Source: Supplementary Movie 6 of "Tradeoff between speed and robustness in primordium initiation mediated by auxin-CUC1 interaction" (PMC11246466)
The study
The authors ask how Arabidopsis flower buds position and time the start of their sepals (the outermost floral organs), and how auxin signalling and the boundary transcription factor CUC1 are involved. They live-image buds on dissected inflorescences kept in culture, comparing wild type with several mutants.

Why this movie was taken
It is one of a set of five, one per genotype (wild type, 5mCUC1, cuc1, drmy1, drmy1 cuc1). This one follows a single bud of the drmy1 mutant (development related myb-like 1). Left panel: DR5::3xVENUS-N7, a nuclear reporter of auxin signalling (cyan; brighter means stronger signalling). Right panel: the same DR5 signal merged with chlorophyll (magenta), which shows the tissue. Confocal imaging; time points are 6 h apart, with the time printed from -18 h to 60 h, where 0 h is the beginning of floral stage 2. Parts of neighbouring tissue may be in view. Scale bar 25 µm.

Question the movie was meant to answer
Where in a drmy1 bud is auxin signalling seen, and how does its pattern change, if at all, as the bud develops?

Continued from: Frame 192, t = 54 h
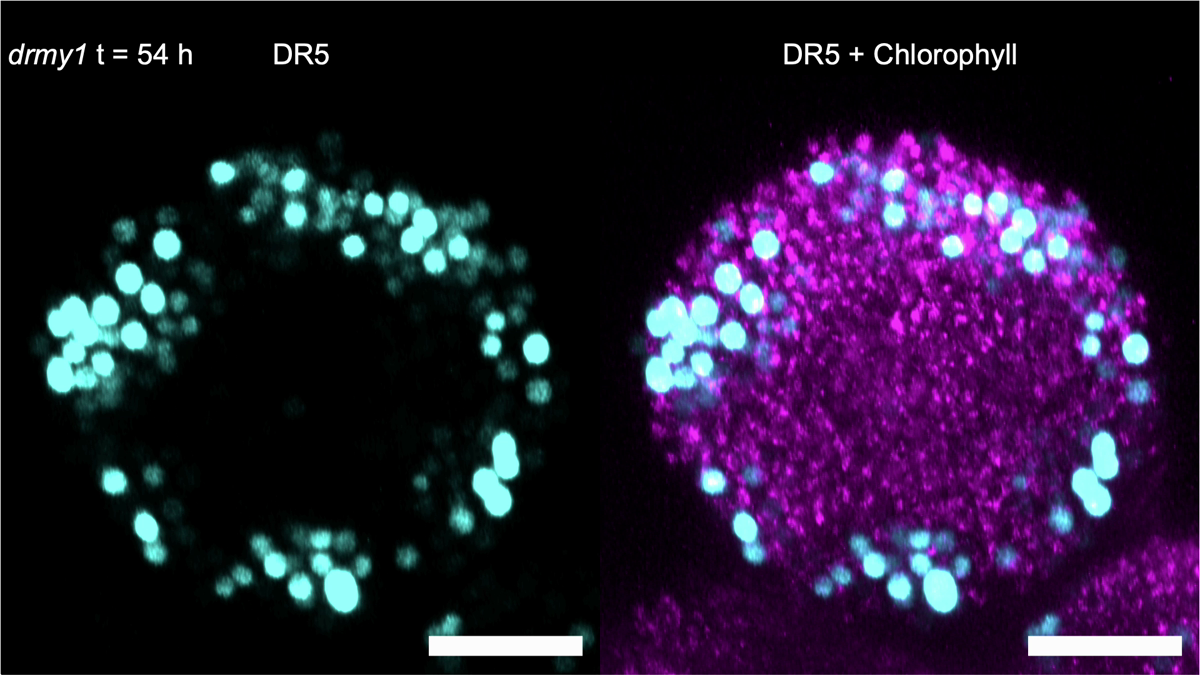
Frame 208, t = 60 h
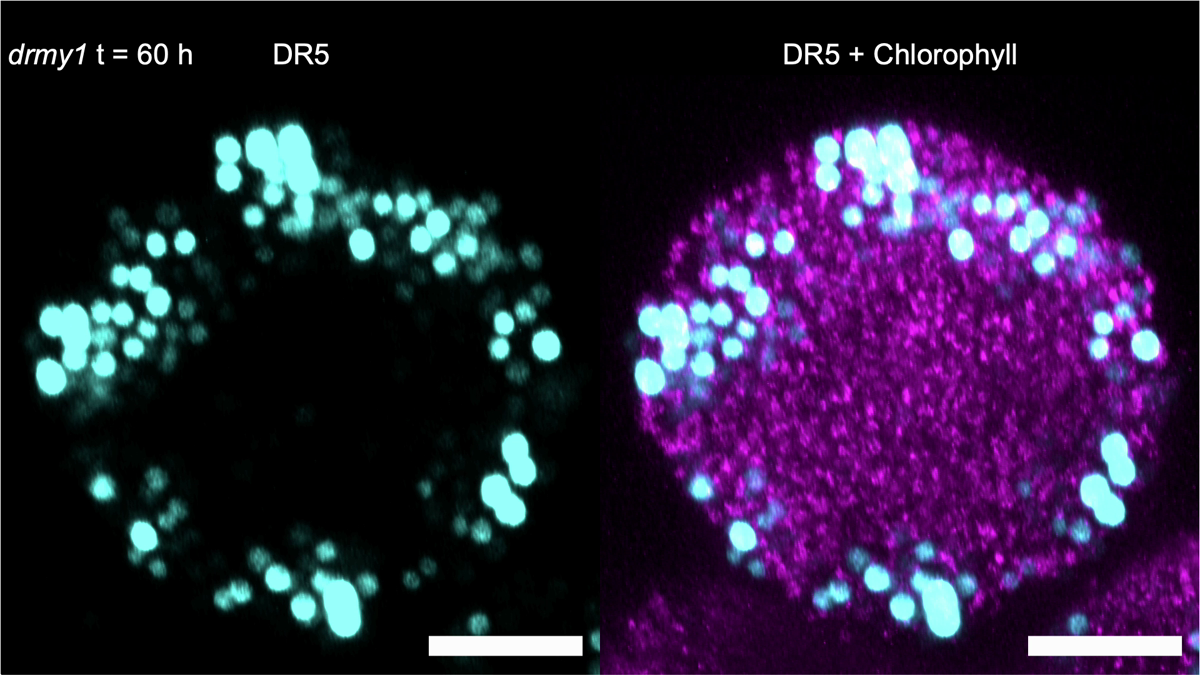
The top focus is a strong auxin-response site: a crowd of intense DR5-positive nuclei is at its outer edge, far too much to rebuild in 6 h from the few visible at 54 h. Those cells were therefore most likely present but unseen at the previous time point.

In the oldest cluster, at least three bright nuclei on the inner side give way to pairs of smaller nuclei, probably daughters. The outermost nuclei stay intense, so this domain is growing by division while its response remains strong, although display saturation hides moderate changes. The isolated four and the upper-flank group barely change, and the basal group gains little, so the foci remain unequal.

By 60 h the drmy1 bud, now about 90 µm across, has confined auxin response to its rim, around a nearly DR5-negative centre, but in about five uneven foci plus weaker cells between them. Four of these lie roughly at outer, inner and lateral positions, and the fifth, the upper-flank group, sits between the outer and a lateral site. If these foci guide initiation, sepals would probably vary in number, position and timing. The rim is still close to circular, so outgrowth itself is not shown.

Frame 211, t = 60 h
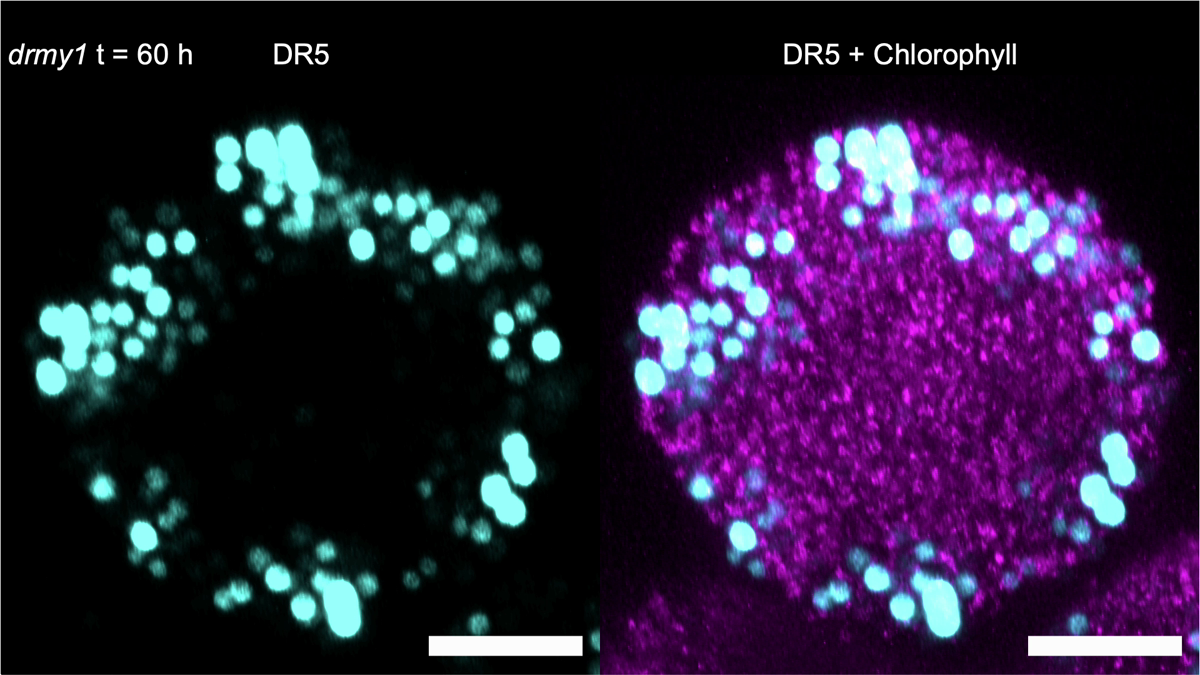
The bud has not changed, because both frames show the same 60 h time point: every DR5-positive nucleus keeps its place and brightness, and the centre stays nearly DR5-negative. No biological time has passed, so this cannot show whether the uneven foci are stable, or whether the weaker cells between them would later be drained of auxin or develop into further sites.

Over the whole movie, this drmy1 bud's auxin response went from two broad flank groups, through a dip around stage 2, to foci that appeared one after another around the rim and grew unequally, partly by division of responding cells. The companion wild-type bud instead keeps two compact lateral groups throughout, adds an outer and then an inner focus, and ends with four separate sites. The drmy1 cuc1 bud is also faint before stage 2 but then forms four main sites, which suggests that CUC1 contributes to the drmy1 pattern. With one bud per genotype, this is suggestive only. The early loss of the neighbouring bud could also have skewed auxin flow here, although the double mutant forms a lateral focus beside a neighbour that is still in place.

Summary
Auxin transport normally concentrates auxin at organ sites, where the transcriptional response reported by DR5 promotes outgrowth. In this drmy1 bud, DR5-positive cells begin as two loose groups on the lateral flanks (-18 h). They look brighter at -12 h, but neighbouring tissue brightens too, so that rise may not be specific to the bud. The flank facing a neighbouring bud then weakens until 6 h, while on the opposite flank two cells brighten between 0 and 6 h as an older pair fades. From 12 h the facing flank recovers. By 18–24 h intense foci appear one after another: on that flank, at the top, in a pair opposite, and near the base. At 30–36 h an upper-flank focus joins them and most foci recruit neighbours. From 42 to 60 h many responding cells divide and their daughters mostly stay bright. Transcription may offset dilution of stable VENUS, but the brightest nuclei saturate the display, so this is not measured. The bud widens from about 60 µm at 12 h to about 90 µm at 60 h, while its centre stays nearly DR5-negative. About five unequal foci remain, with weaker positive cells between them. The missing top focus at 54 h was most likely a sampling effect, because it is present at 60 h and the tissue edge is unbroken. The rim stays nearly circular, so sepal outgrowth is not shown.

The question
Auxin signalling is seen around the bud periphery and is almost absent from the centre. Its pattern changes from two diffuse flank groups (-18 h), through a dim, broken ring (0–12 h), to about five foci of unequal size and uneven spacing (36, 48 and 60 h). Weaker positive cells persist between foci, so the response never resolves into four clean, evenly spaced maxima. The companion wild-type bud differs: compact lateral groups are present from -18 h, an outer focus follows at 18–24 h and an inner one at 30–36 h, giving four separate sites. Thus in drmy1 the lateral sites lose focus and rebuild late, while the outer and inner sites are not obviously delayed in this bud, and an extra focus forms between the outer and one lateral site. The movie answers clearly where signalling occurs and that it changes. It answers only partly what drmy1 does, because one bud cannot show how variable drmy1 buds are and sepal positions are not directly visible.

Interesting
1. Foci grow partly by division. Hazy signals at 24, 30, 42 and 48 h are each followed 6 h later by compact nuclei, as expected for cells in mitosis, and large bright nuclei give way to smaller pairs. Early differences between cells could thus be passed on and enlarged by lineage. I am fairly confident of division, less so of inheritance. Tracking cells with a membrane marker and a short-lived DR5 reporter, imaged below saturation, would test it.

2. Foci differ in recruitment. The isolated pair at 36 h becomes four cells by 60 h, apparently mostly through division, while other foci switch on neighbours. Local PIN polarity or auxin supply may differ. Confidence is moderate; imaging PIN1 with DR5, and an auxin-level sensor such as R2D2, would test it.

3. The first large focus forms at 18 h on the flank facing a neighbouring bud whose signal was lost by 12 h. That neighbour may have drained or otherwise limited auxin there. Confidence is low: better imaging could contribute, and in the companion drmy1 cuc1 bud a lateral focus forms by 12–18 h beside a neighbour still in place. Ablating neighbours at defined times, with unablated controls in both drmy1 and wild type, would test this.

